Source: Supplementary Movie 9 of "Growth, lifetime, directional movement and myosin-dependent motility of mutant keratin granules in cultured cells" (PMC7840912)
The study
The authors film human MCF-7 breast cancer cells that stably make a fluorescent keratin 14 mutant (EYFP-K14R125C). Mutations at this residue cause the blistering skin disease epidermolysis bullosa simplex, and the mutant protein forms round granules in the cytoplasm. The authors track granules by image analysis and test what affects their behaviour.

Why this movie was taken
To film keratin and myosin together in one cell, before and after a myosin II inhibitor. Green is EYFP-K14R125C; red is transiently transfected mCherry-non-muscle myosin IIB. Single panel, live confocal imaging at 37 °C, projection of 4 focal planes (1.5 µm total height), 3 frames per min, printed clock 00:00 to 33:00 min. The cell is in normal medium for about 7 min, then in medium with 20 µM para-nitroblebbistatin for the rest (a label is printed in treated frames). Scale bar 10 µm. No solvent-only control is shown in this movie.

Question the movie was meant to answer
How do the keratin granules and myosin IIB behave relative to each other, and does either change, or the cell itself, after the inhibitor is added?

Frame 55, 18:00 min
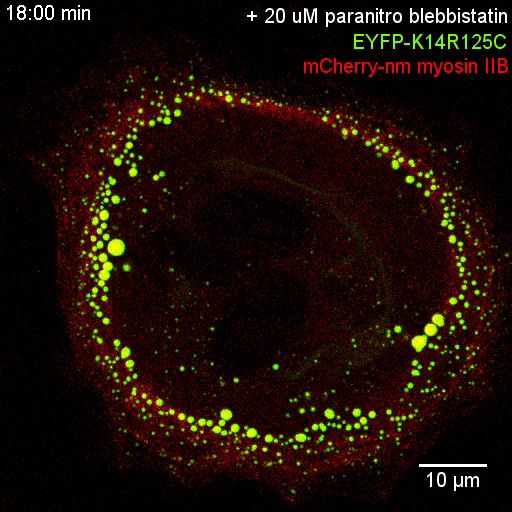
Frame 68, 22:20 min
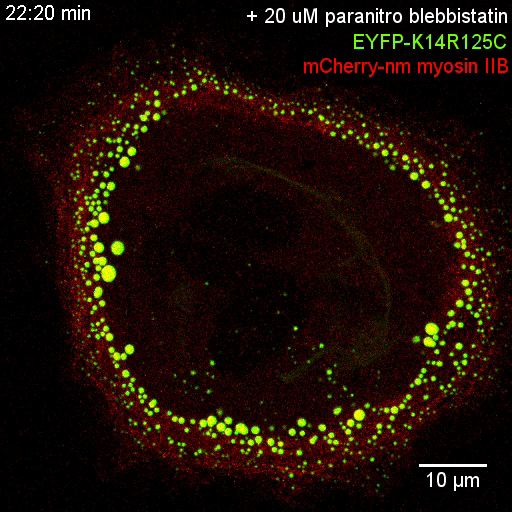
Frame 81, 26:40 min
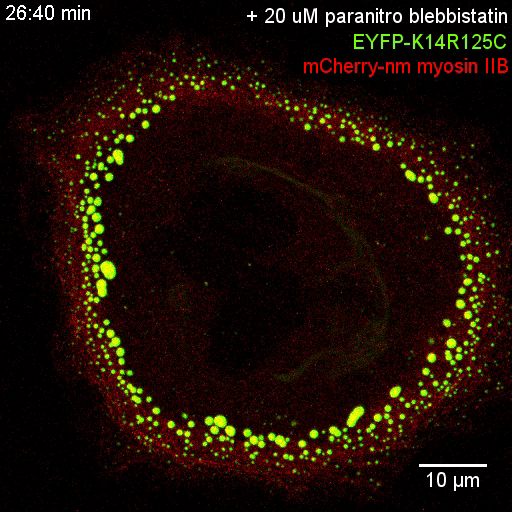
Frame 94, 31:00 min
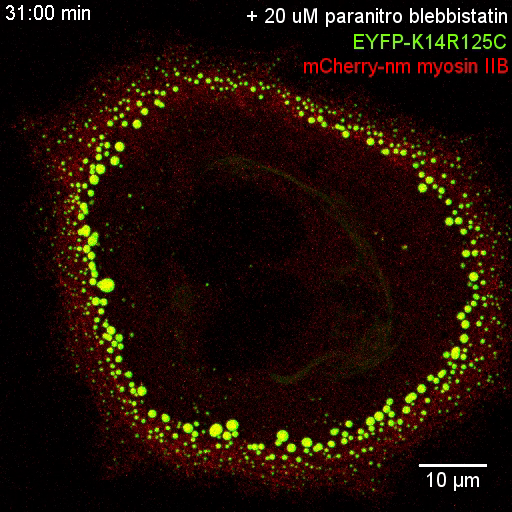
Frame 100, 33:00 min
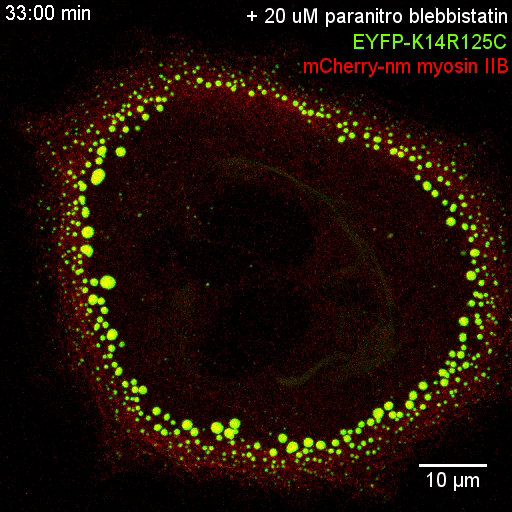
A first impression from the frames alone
Large granules dissolve while smaller touching or nearby granules survive, the reverse of passive ripening. Seen: on the left, the largest granule (about 2.4 µm) shrinks from about 20:40 and is gone by 24:20, while much smaller granules just outside it stay bright. The same happens again on the left (27:20-29:40) and to the lower-belt body that had just formed by fusion. Established: passive coarsening (Ostwald ripening) feeds large bodies from small ones, so the largest should outlast the smallest. Inference: a local activity (kinase, chaperone or solubility gradient) or an age-dependent switch may dissolve granules and override surface-tension-driven coarsening. The fusion-then-loss pattern resembles a timed life cycle more than simple aggregation.

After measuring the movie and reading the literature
Keratin granules vanish at the inner rim
Large mutant-keratin granules do vanish while smaller ones farther out survive, but in two other cells the granule lost is usually the innermost and no more often the largest than chance, which matches the inner disassembly zone the source paper already reports.

First, what cannot be settled. The named granules are wider than the 1.5 µm slab and saturated, so this movie cannot show that their keratin dissolved. The file also contains a warning: when the focus jumps for one frame at the medium change, two granules that looked like fading haze are large and sharp, and one later re-enters the slab at full size. The main example, a 2.6 µm granule lost between 20:40 and 24:00, has a radius curve and a red signal compatible with rising out of the slice. I give true dissolution even odds there, and more for the lower-belt fusion product. A similar granule lost before drug did not reappear in the raised plane.

The image events themselves are as the first reader described. Across this movie a smaller neighbour survived in 90 of 106 local sets. But a larger neighbour survived in 44 of 106, so large-first is not a rule.

Is it size or place? In Movies 1 and 7, two other cells, the granule lost was the innermost of its local set in 260 of 321 losses, where chance gives 122, and the largest in 123, exactly chance. Where the two differ, it was the innermost 148 times and the largest 11 times. Fits resampled by track agree: depth is strong, size is weak in Movie 1 and not clear of zero in Movie 7. My selection of isolated losses with surviving neighbours inflates the innermost count somewhat. Against this reading, the main movie's own fit favours size over depth, and its largest granules are lost above chance (62 against 39). Slab exit and the spreading, non-circular cell may explain that, but I have not shown it.

Movie 7, with a 3.44 µm slab, shows granules of 1.5-1.7 µm shrinking to nothing in about four minutes, so true disassembly is well supported in general.

What is seen is where granules are lost. The cause is untested: a local activity, a solubility gradient and age all remain open. Because loss tracks position, it is not a contest between large and small droplets in one shared solution, so the contrast with ripening tells little (inference).

The source paper reports the phenomenon: an inner ring of disappearance (Fig. 3C), shrinkage only in the inner zone (Fig. 4D), and a three-granule fusion product followed to its end (Fig. 2E). Fusing granules live longer than solo ones, against a fusion-started death clock. What is left is a local count and a focus warning. This is an ordinary result.

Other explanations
1. Rising out of the 1.5 µm slab. For: 2 directly caught cases, K and H; a sphere leaving a slab fits G1 best (rms 0.11 px against 0.18 for volume-linear); red of G1 and G2 lies at the 1st-4th percentile for their radius (5.5-6.6 px), as in K, while L and G3 stay nearer the population. Against: cap-exit does not win for G2 (0.14 against 0.13 area-linear) and hardly for G3 (0.12 against 0.14); H shows no red deficit on entry; L had no large body in the raised plane; loss continues in the 3.44 µm slab. About 45-50% for G1 and G2; under 10% as the general cause.
2. Size itself, or reverse ripening. For: main movie (size 0.46; largest lost in 62 of 106 against 39) and a small term in Movie 1. Against: largest lost at chance in Movies 1 and 7 (123 of 321 against 122), a larger neighbour surviving in 198 of 321, no size term clear of zero in Movie 7. No transfer of material was measured. About 10-15%.
3. Age timer. Not separable from position here. Fusing granules live longer (25.8 against 18.5 min), which speaks against fusion starting a death clock. About 15-20% as a contributor.
4. Blebbistatin. Losses also occur before drug and in untreated Movie 1. Under 5% as the cause of loss; it may still alter this cell's geometry.
5. Bleaching. Neighbours stay bright. Under 2%.

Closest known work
PMC7840912 (source, opened) is nearest: same cells, same growth, fusion, inward transport and rapid inner-zone disassembly. Left over here: the local count of innermost against largest, and the z-exit warning for this movie; both are refinements, not a new phenomenon.
PMC7177522 (opened in passages): model of K14 R125P cells that infers disassembly to soluble keratin as particles move inward; no single-granule size test.
Seen only as search results, not opened: PMC8714116 (R125P aggregate model), PMC13643503 (reverse ripening of transcriptional condensates), PMC8217494 (active coacervates), PMC4296509 and PMC12107180 (P granules).

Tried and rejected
Integrated EYFP through each loss: unusable (saturation, thin slab). Radius-curve models: do not decide G2 or G3. Red bleed-through as thickness readout: suggestive, but H on entry contradicts it. First hazard fits counted rows, not tracks, and mixed fusions and interior granules; replaced by a check (isolated losses, belt only, resampled by track). The statement in my first draft that large granules are lost first because they arrive first was too wide: outside the main movie the largest is lost only at chance. Fits of H at frames 18-21 locked on neighbours. Diameters in a check used a wrong pixel size (scale by 0.75) and include scale-bar objects. Full-depth stacks, photoconversion and kinase or chaperone inhibition cannot be tested with these files.

